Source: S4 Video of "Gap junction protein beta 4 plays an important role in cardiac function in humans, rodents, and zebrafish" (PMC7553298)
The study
The authors follow up a GJB4 variant found in a family with hypertrophic cardiomyopathy, using patient and rodent hearts, patient-derived cells, and zebrafish in which the GJB4 orthologue (Cx34.4) is targeted by injecting CRISPR/Cas9 into 1-4-cell embryos.

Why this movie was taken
S3 and S4 Videos are the control and GJB4-knockout pair. Neither is captioned; from the order in the text S4 is probably the knockout, but this is not confirmed. It shows the heart of one living Tg(myl7:mRFP) larva, 5 days post-fertilization, on its back in agarose. Heart muscle cells express red fluorescent mRFP, shown here in grey. Single panel, epifluorescence, recorded at 100 frames/s for 10 s; images were Fourier-filtered to reduce background. The file has many repeated frames, so playback timing is uncertain. No clock, scale bar or labels; the paper measures the ventricle, and its related figure marks ventricle and atrium.

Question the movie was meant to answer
How do the heart chambers change in size and shape, and how do their walls move, during beating?

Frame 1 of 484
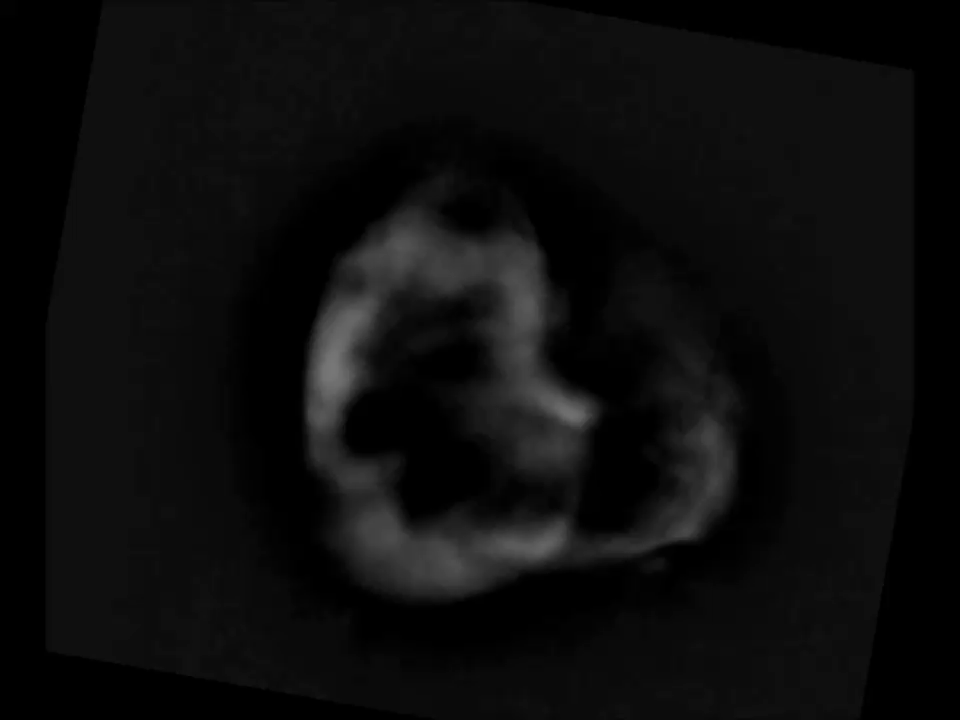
A five-day-old zebrafish larva pumps blood with a two-chambered heart: a thin-walled atrium fills from the veins and pushes blood through the atrioventricular canal into a thicker ventricle, which ejects it into the outflow tract. In zebrafish generally, each beat starts at pacemaker cells at the venous inflow, spreads through gap junctions across the atrium, slows at the canal, then sweeps the ventricle; calcium release in each myocyte turns that wave into contraction. Because Cx34.4 is a gap junction protein, the experiment asks whether its loss alters chamber size, shape or wall motion. This larva is probably the knockout, though that is unconfirmed.

Only myocardium carries mRFP, so blood, endocardium and valve leaflets are unseen. The larger chamber with the broad, strong wall is most likely the ventricle, and the fainter, thinner-walled one beside it the atrium. Two bright myocardial lips between them probably mark the canal, where the wall folds inward. Ridges projecting into the ventricular lumen may be early trabeculae, which form by this age.

The ventricle holds a wide, open lumen, so it is probably relaxed and at least partly filled. One frame cannot fix the phase, and filtering may deepen the dark lumen and exaggerate wall edges.

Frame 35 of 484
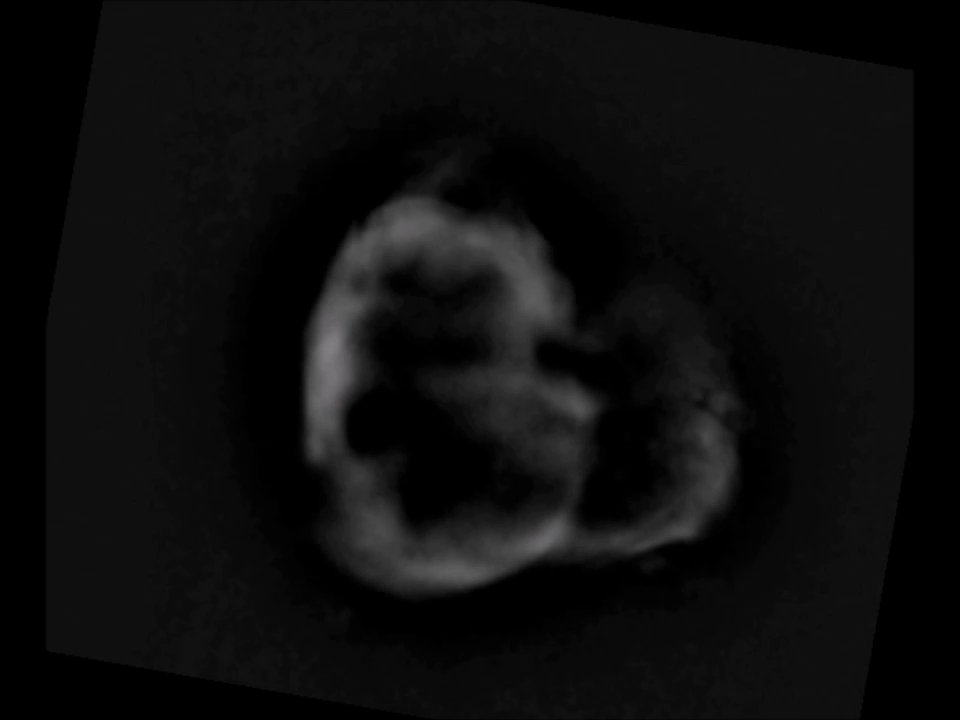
The ventricle fills through this interval, with no contraction in between. Its upper lumen widens at every change of picture as the atrial-side wall thins slightly, the shoulder facing the atrium rounds outward and the roof rises into the dark space held by a faint cone at the probable outflow end. In general, calcium reuptake lets myocytes lengthen while incoming blood stretches them. A hazy patch that briefly covers part of the upper lumen is probably roof myocardium seen obliquely as it moves through focus, not a wall closing in.

The atrial roof draws in toward the canal as the ventricle widens, so atrial shortening is probably pushing blood onward. The far atrial wall hardly shifts, and the canal lips sharpen without closing.

The ventricle's outer wall keeps the same outer outline, but its inner face draws back from the lumen, so the wall thins there too. One dark pocket beside it keeps nearly the same shape, perhaps a filtering imprint, so darkness alone is a poor measure of filling. With uncertain timing and no confirmed control, none of this can yet be assigned to Cx34.4 loss.

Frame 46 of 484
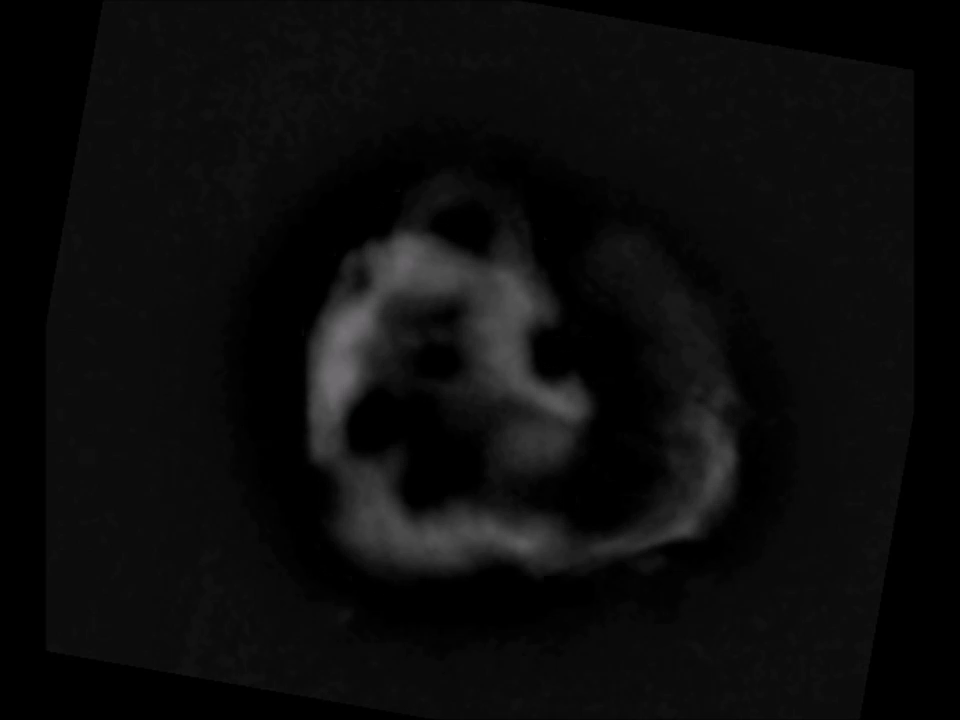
The ventricle is now contracting while the atrium fills, the alternation expected of two chambers activated in sequence. Ventricular myocardium draws in at the probable outflow end, where the upper lumen shrinks, and on the lower side, where the wall flattens and buckles inward. As the ventricular border facing the atrium retracts, the atrial cavity widens toward it and the faint atrial roof extends outward, probably as venous blood enters a relaxed atrium. In general, ventricular shortening can also help draw blood in by pulling on the canal. The whole change arrives in one step, so the onset and spread of this contraction are unseen.

The outer wall opposite the atrium takes part: its outer edge hardly shifts, but its inner face moves toward the lumen and the wall thickens, as expected when shortening myocytes bulk inward. The dark pocket beside it keeps nearly the same outline despite contraction, strengthening the case for a filtering imprint there, so emptying cannot be judged from darkness alone.

A faint loop beyond the ventricle may be the outflow tract distending with ejected blood, or partly an imprint of the vacated wall. The dark continuity between chambers does not show an open valve, because the leaflets are unlabelled.

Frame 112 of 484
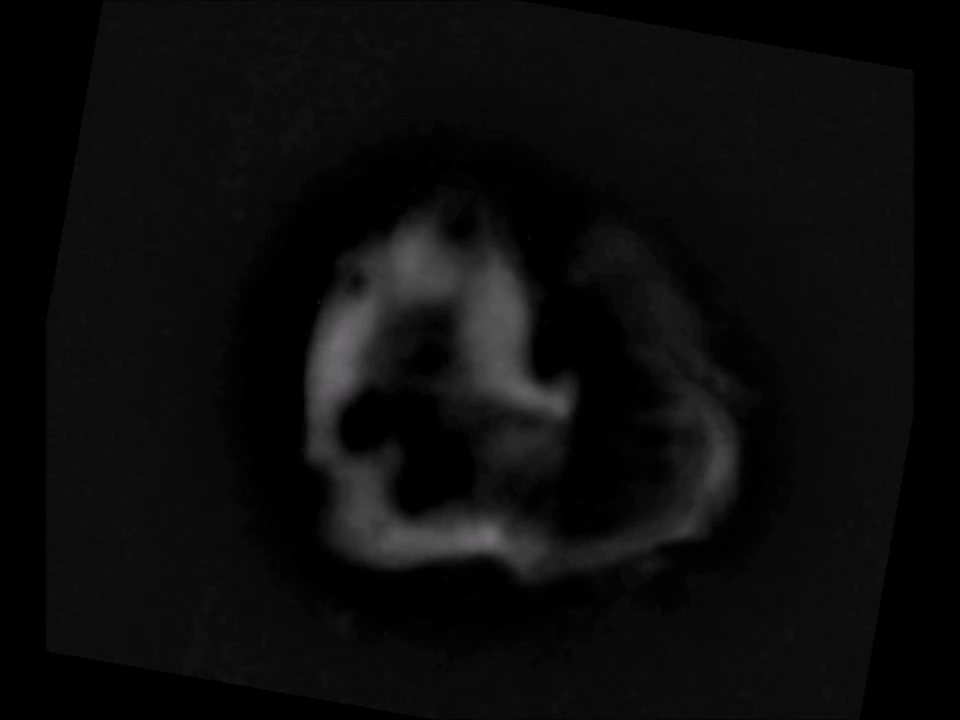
The interval joins the end of one ventricular contraction to the next one, with the filling between them unseen. First the ventricle begins to relax: its lower wall sags outward, the upper lumen widens as the atrial-side wall thins, and the atrial roof starts to draw inward. The heart then changes in one step to a contracting ventricle and a wide atrium, so a large part of a beat, at least, is missing between those two pictures.

From there contraction strengthens. The wall facing the atrium thickens into a broad band and pulls inward with the canal lip, the roof draws down, and the lower wall lifts and flattens. The outer wall thickens toward the lumen while its outer edge stays almost still. At the step the outflow end stands farther out than before, probably because that region has not yet shortened in the new contraction. The missing filling prevents reading this as a conduction delay.

The outflow loop is smaller early in this contraction than at the end of the previous one, which fits a tract that had emptied by recoil in between, though an imprint of vacated wall remains possible. By the end the atrial roof looks sharper, which may be the first hint of atrial tension, but the chamber is still wide.

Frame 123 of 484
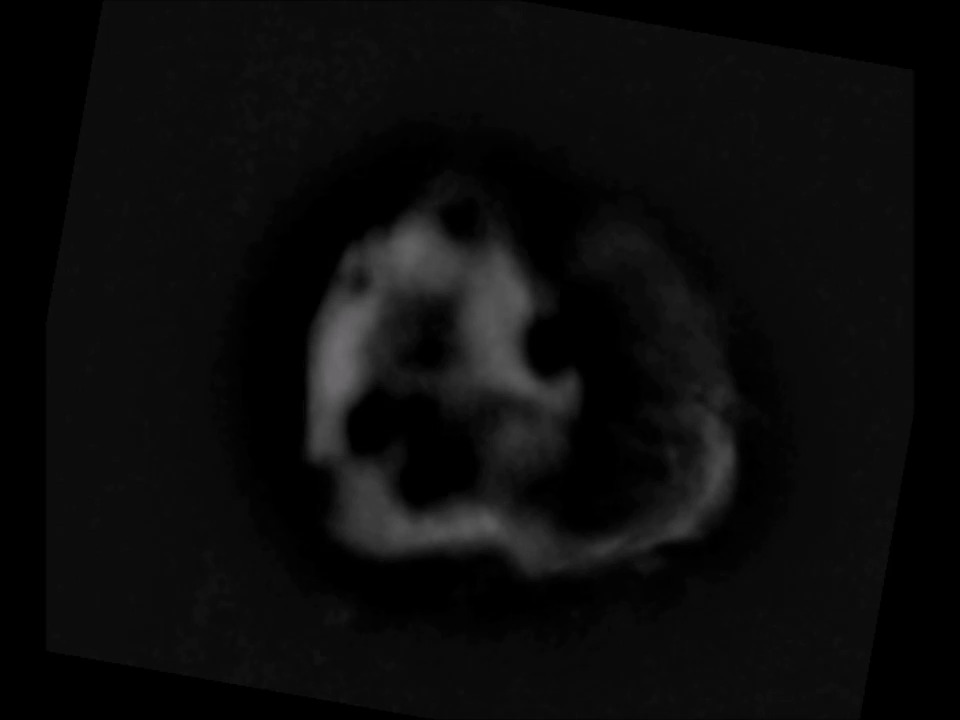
The ventricle is well into contraction and the atrium is wide and probably still filling. The lower ventricular wall lifts further toward the lumen, and the outer wall thickens inward behind an almost fixed outer edge. The atrial roof, sharper and straighter before, bows slightly outward and grows fainter, as a relaxed wall would when venous blood stretches it.

The wall facing the atrium behaves differently: its upper shoulder pushes outward while a hollow deepens beside the blunter canal lip. Uneven shortening could fold it this way, but so could twisting of the heart. The ventricular roof sits slightly farther out and the shoulder is less drawn in than before, so this picture may come from a slightly earlier stage of another contraction rather than a later moment of the same one.

The faint outflow loop is a little clearer, fitting either ejected blood or an imprint of vacated wall. The heart looks unchanged and then shifts in one step because frames are repeated, so this is not evidence of a cardiac pause.

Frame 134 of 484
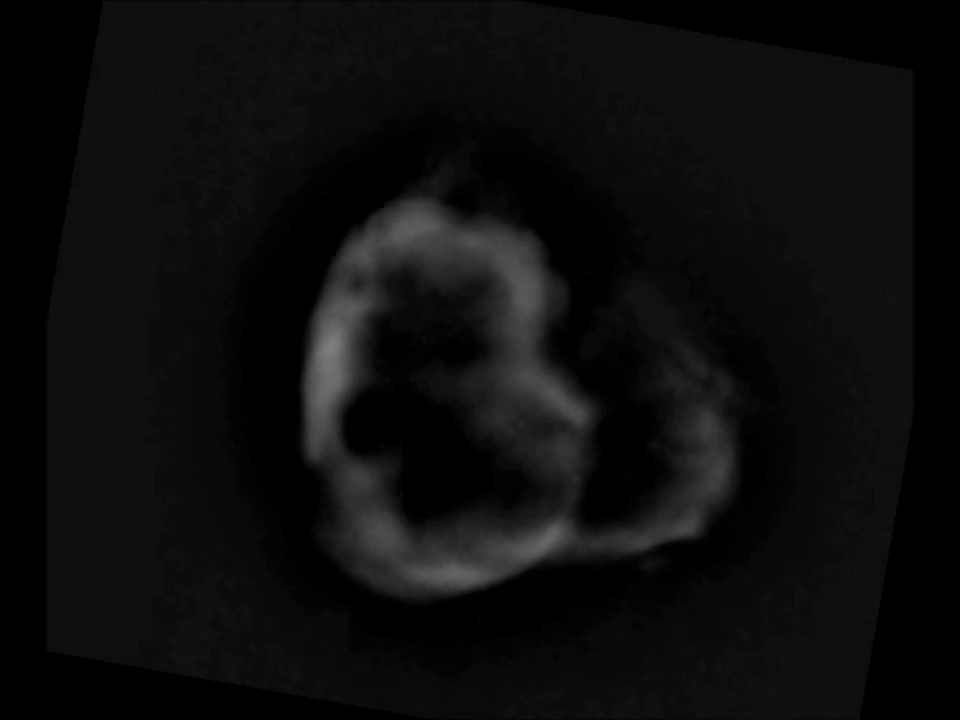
The ventricle has relaxed and filled while the atrium has emptied, giving a clear contrast between the two chamber states. Ventricular myocardium thins on the atrial side as the upper lumen widens, the outer wall thins from its inner face, and the lower wall, buckled inward before, now bows outward in a smooth curve. The atrium does the opposite: its roof draws down toward the canal and its far wall looks broader, as expected when atrial myocytes shorten and push blood onward. Blood itself is unlabelled, so its passage is inferred. The end of ejection and the filling are skipped in one step.

The hollow beside the canal lip opens out, so it was at least partly real wall folding. A faint curved border now joins the lips, as it did when the ventricle filled before, probably the canal's muscular rim; it does not show valve closure. The outer edge of the outer wall and the dark pocket beside it still barely change, and the outflow loop fades as the ventricle expands. The two chambers are again found in opposite states, with no obvious failure of atrioventricular coordination, though the delay between them cannot be measured.

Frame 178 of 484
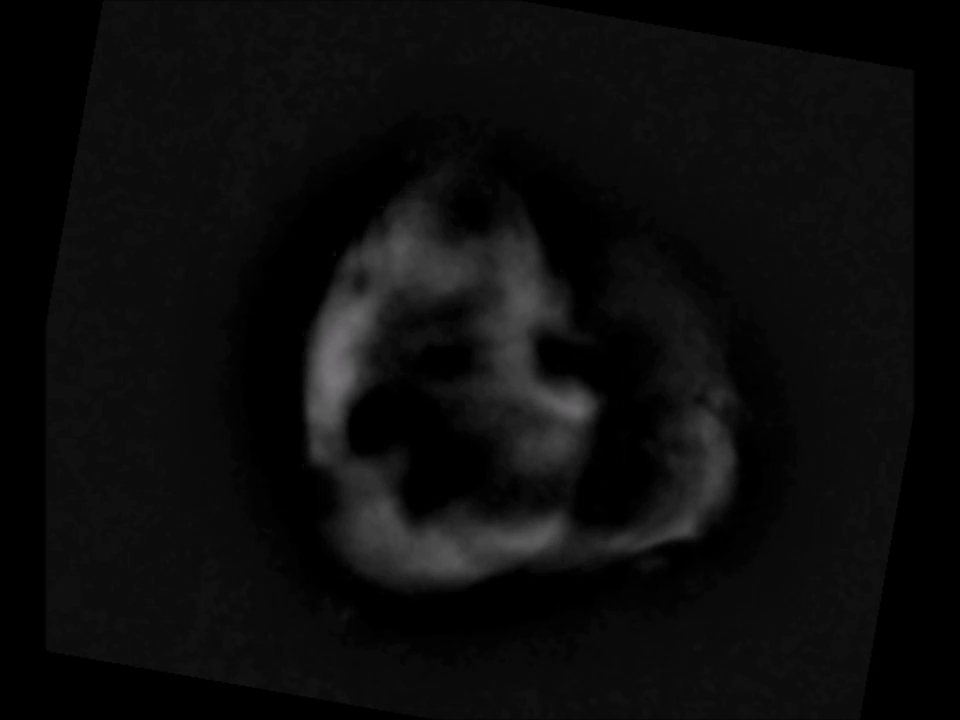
The ventricle goes from full into early contraction, starting beside the canal, and by the last picture it is already relaxing, with peak contraction unseen. Shortening shows first on the atrial side, where the wall beside the canal folds into a hollow and its myocardium thickens into the upper lumen while the roof and lower wall still hold their filled outline. The lower wall then begins to flatten and split into two bands. This local order fits activation entering from the canal; in zebrafish larvae the action potential crosses the canal slowly and then spans the ventricle rapidly [PMC4161048]. Wall motion with uncertain timing cannot measure conduction. The atrial roof lifts outward and dims as this contraction starts, as expected when the atrium begins to refill.

The last step skips most of a beat or more. The atrial-side wall is thinner again while the outer wall is still thick on its inner face, and the atrial roof has drawn in, so the ventricle is probably relaxing and the atrium emptying. The outflow end now carries a cone with fluorescent walls around a small dark space. This is probably the myocardial base of the outflow tract still stretched by blood just ejected; tilting remains possible.

A ridge across the ventricular lumen sharpens with the fold beside the canal and then blurs, perhaps folded wall or a trabecula moving through focus.

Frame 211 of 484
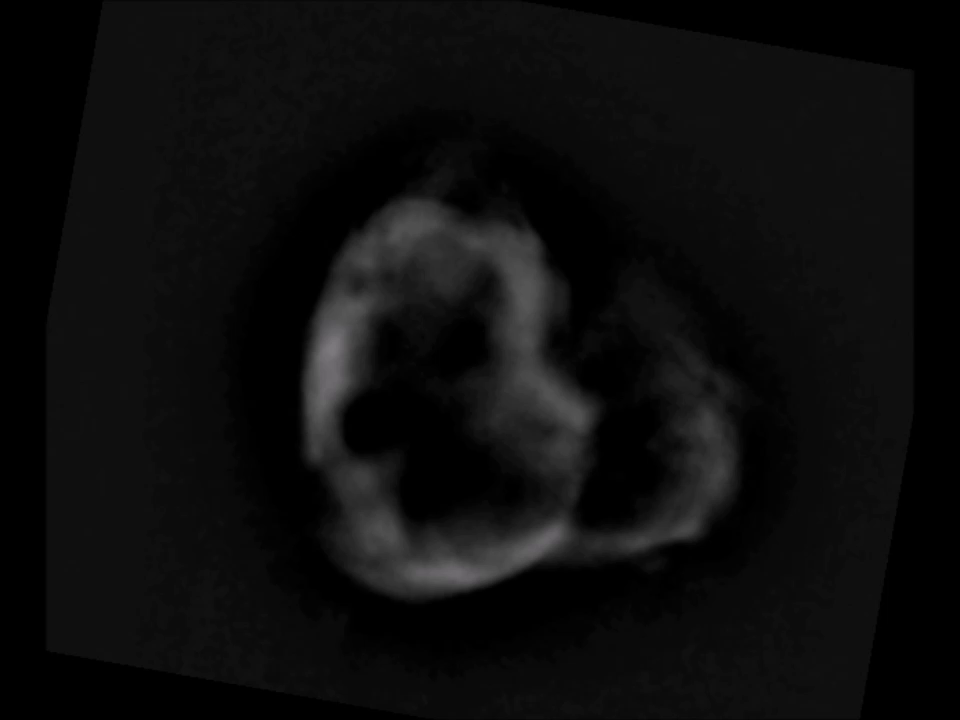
The ventricle continues to relax and fill while the atrium empties into it. The upper lumen widens as the walls on the atrial side and the outer side both thin, the lower wall settles into a smooth outward bow, and the outflow end rounds off as its cone shrinks. In general, calcium reuptake lets myocytes lengthen, and incoming blood stretches them. The folded hollow beside the canal lip opens out late, and a hazy patch appears under the roof, probably roof myocardium moving through focus.

The atrial roof was already drawn in at the start and moves further toward the canal, while the far atrial wall looks broader. Atrial shortening therefore probably accompanies ventricular filling here; a purely passive first phase cannot be separated out.

The cone fades as the lumen reopens, supporting the view that it was outflow myocardium stretched by ejection, though tilt is still possible. The outer ventricular wall keeps an almost fixed outer edge, so this view shows lopsided motion of the outline in relaxation as well as contraction; without a confirmed control, that cannot be attributed to Cx34.4 loss.

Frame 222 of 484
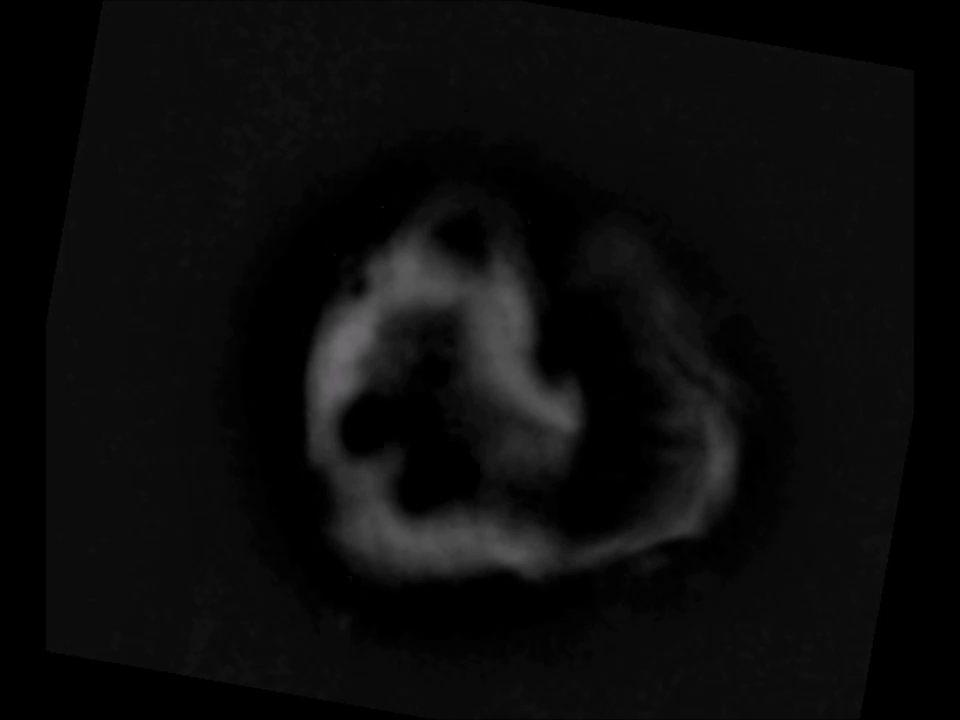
The ventricle is now strongly contracted and probably near the end of ejection, while the atrium is large again; the onset of this contraction is skipped. On the atrial side, ventricular myocardium thickens and draws inward, narrowing the upper lumen and folding again into a hollow beside the canal lip. The lower wall changes from a thin outward bow to a thick, nearly flat band, and the outer wall thickens from its inner face, as expected when myocytes shorten around the chamber. At the outflow end, the cone returns with fluorescent walls around a dark space, and its repeated pairing with ventricular narrowing strengthens the stretched-outflow reading over random tilt.

The atrial roof lies farther out and the cavity widens toward the retracted ventricle, probably through venous inflow helped by the ventricle's pull. The faint border joining the canal lips fades and the lips sit farther apart. That may be canal myocardium stretched or moved out of focus; with leaflets unlabelled, it does not show backflow.

The outer edge of the outer wall and the pocket beside it still barely change, so the lopsided outline recurs although the wall itself thickens.

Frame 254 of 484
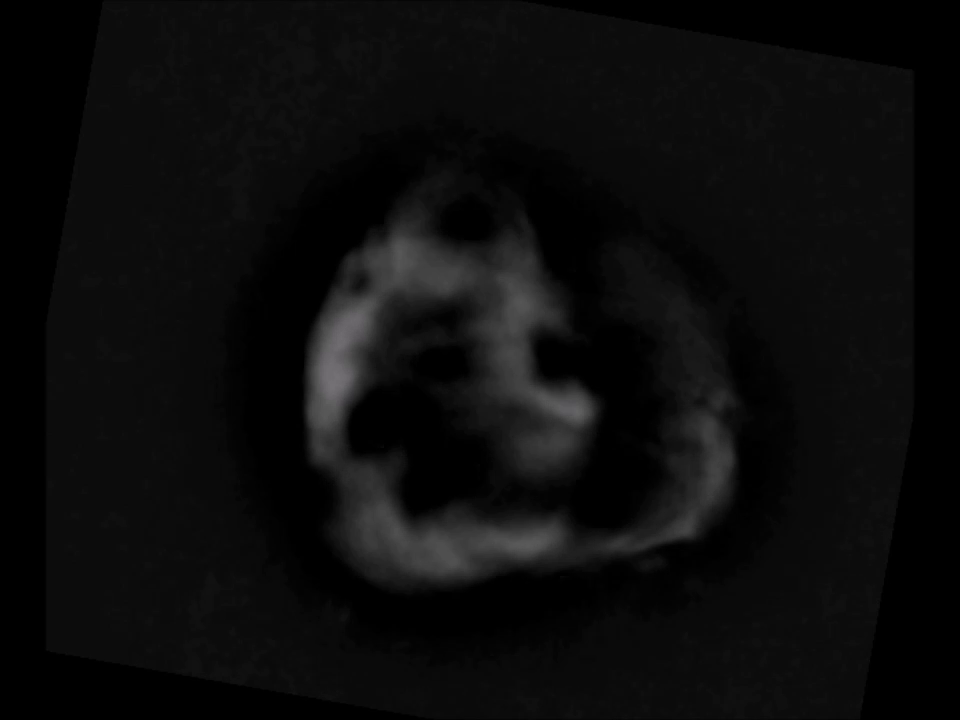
The ventricle passes from the end of ejection into early relaxation, while the atrium is still large. After little change, the ventricular shoulder facing the atrium pushes outward, the atrial-side wall thins and the upper lumen widens; the roof rises toward the outflow cone. The canal lip shifts slightly toward the atrium, deepening the hollow beside it. The lower wall begins to sag outward at its end away from the canal, yet stays thick and drawn up near the canal. Myocytes in different regions may be lengthening out of step, although twisting of the whole heart could produce the same pattern.

A ridge reappears across the upper lumen, probably a trabecula or wall fold brought into focus by this movement. The outflow cone persists as the ventricle starts to widen, so it does not simply follow ventricular narrowing, as I implied before. In fish generally the bulbus swells with each ejection and recoils afterwards [PMC4735684], so outflow tissue could stay distended after peak ejection.

The inner margin of the atrial roof spreads into the cavity, perhaps the first sign of atrial shortening, though its outer line has hardly moved. The outer wall's outline again stays fixed, while its inner face starts to draw back.

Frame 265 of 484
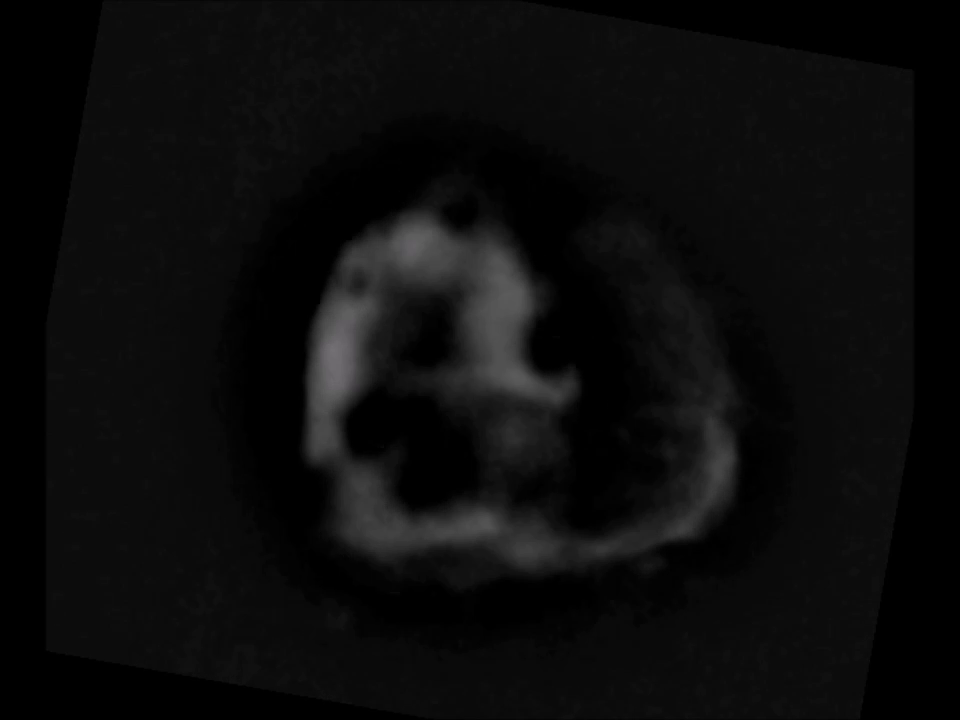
The ventricle is contracting again in what is probably a later beat, and the atrium is wide. The change arrives in one step and does not continue the relaxation that had begun: the outer wall is thinner on its inner face than just before, while the atrial-side wall is much thicker and the lower wall has lifted. A single contraction would not thin one side while thickening the others, so the ventricle most likely filled and started a new contraction unseen. Ventricular myocytes on the atrial side have shortened first in this view: the shoulder that bulged toward the atrium is drawn in, its myocardium forms a thick, smooth band, and the lower wall flattens and kinks near the canal.

The canal lip retracts with the ventricle and narrows to a point, and the ridge now runs from its base across the lumen, as in earlier views of the start of contraction. The outflow cone is small, which fits a tract that emptied during the unseen filling and has not yet been refilled by this beat.

The atrial roof is faint and bowed far outward, consistent with a relaxed atrium taking in venous blood. The outer ventricular wall's outer edge again hardly moves.

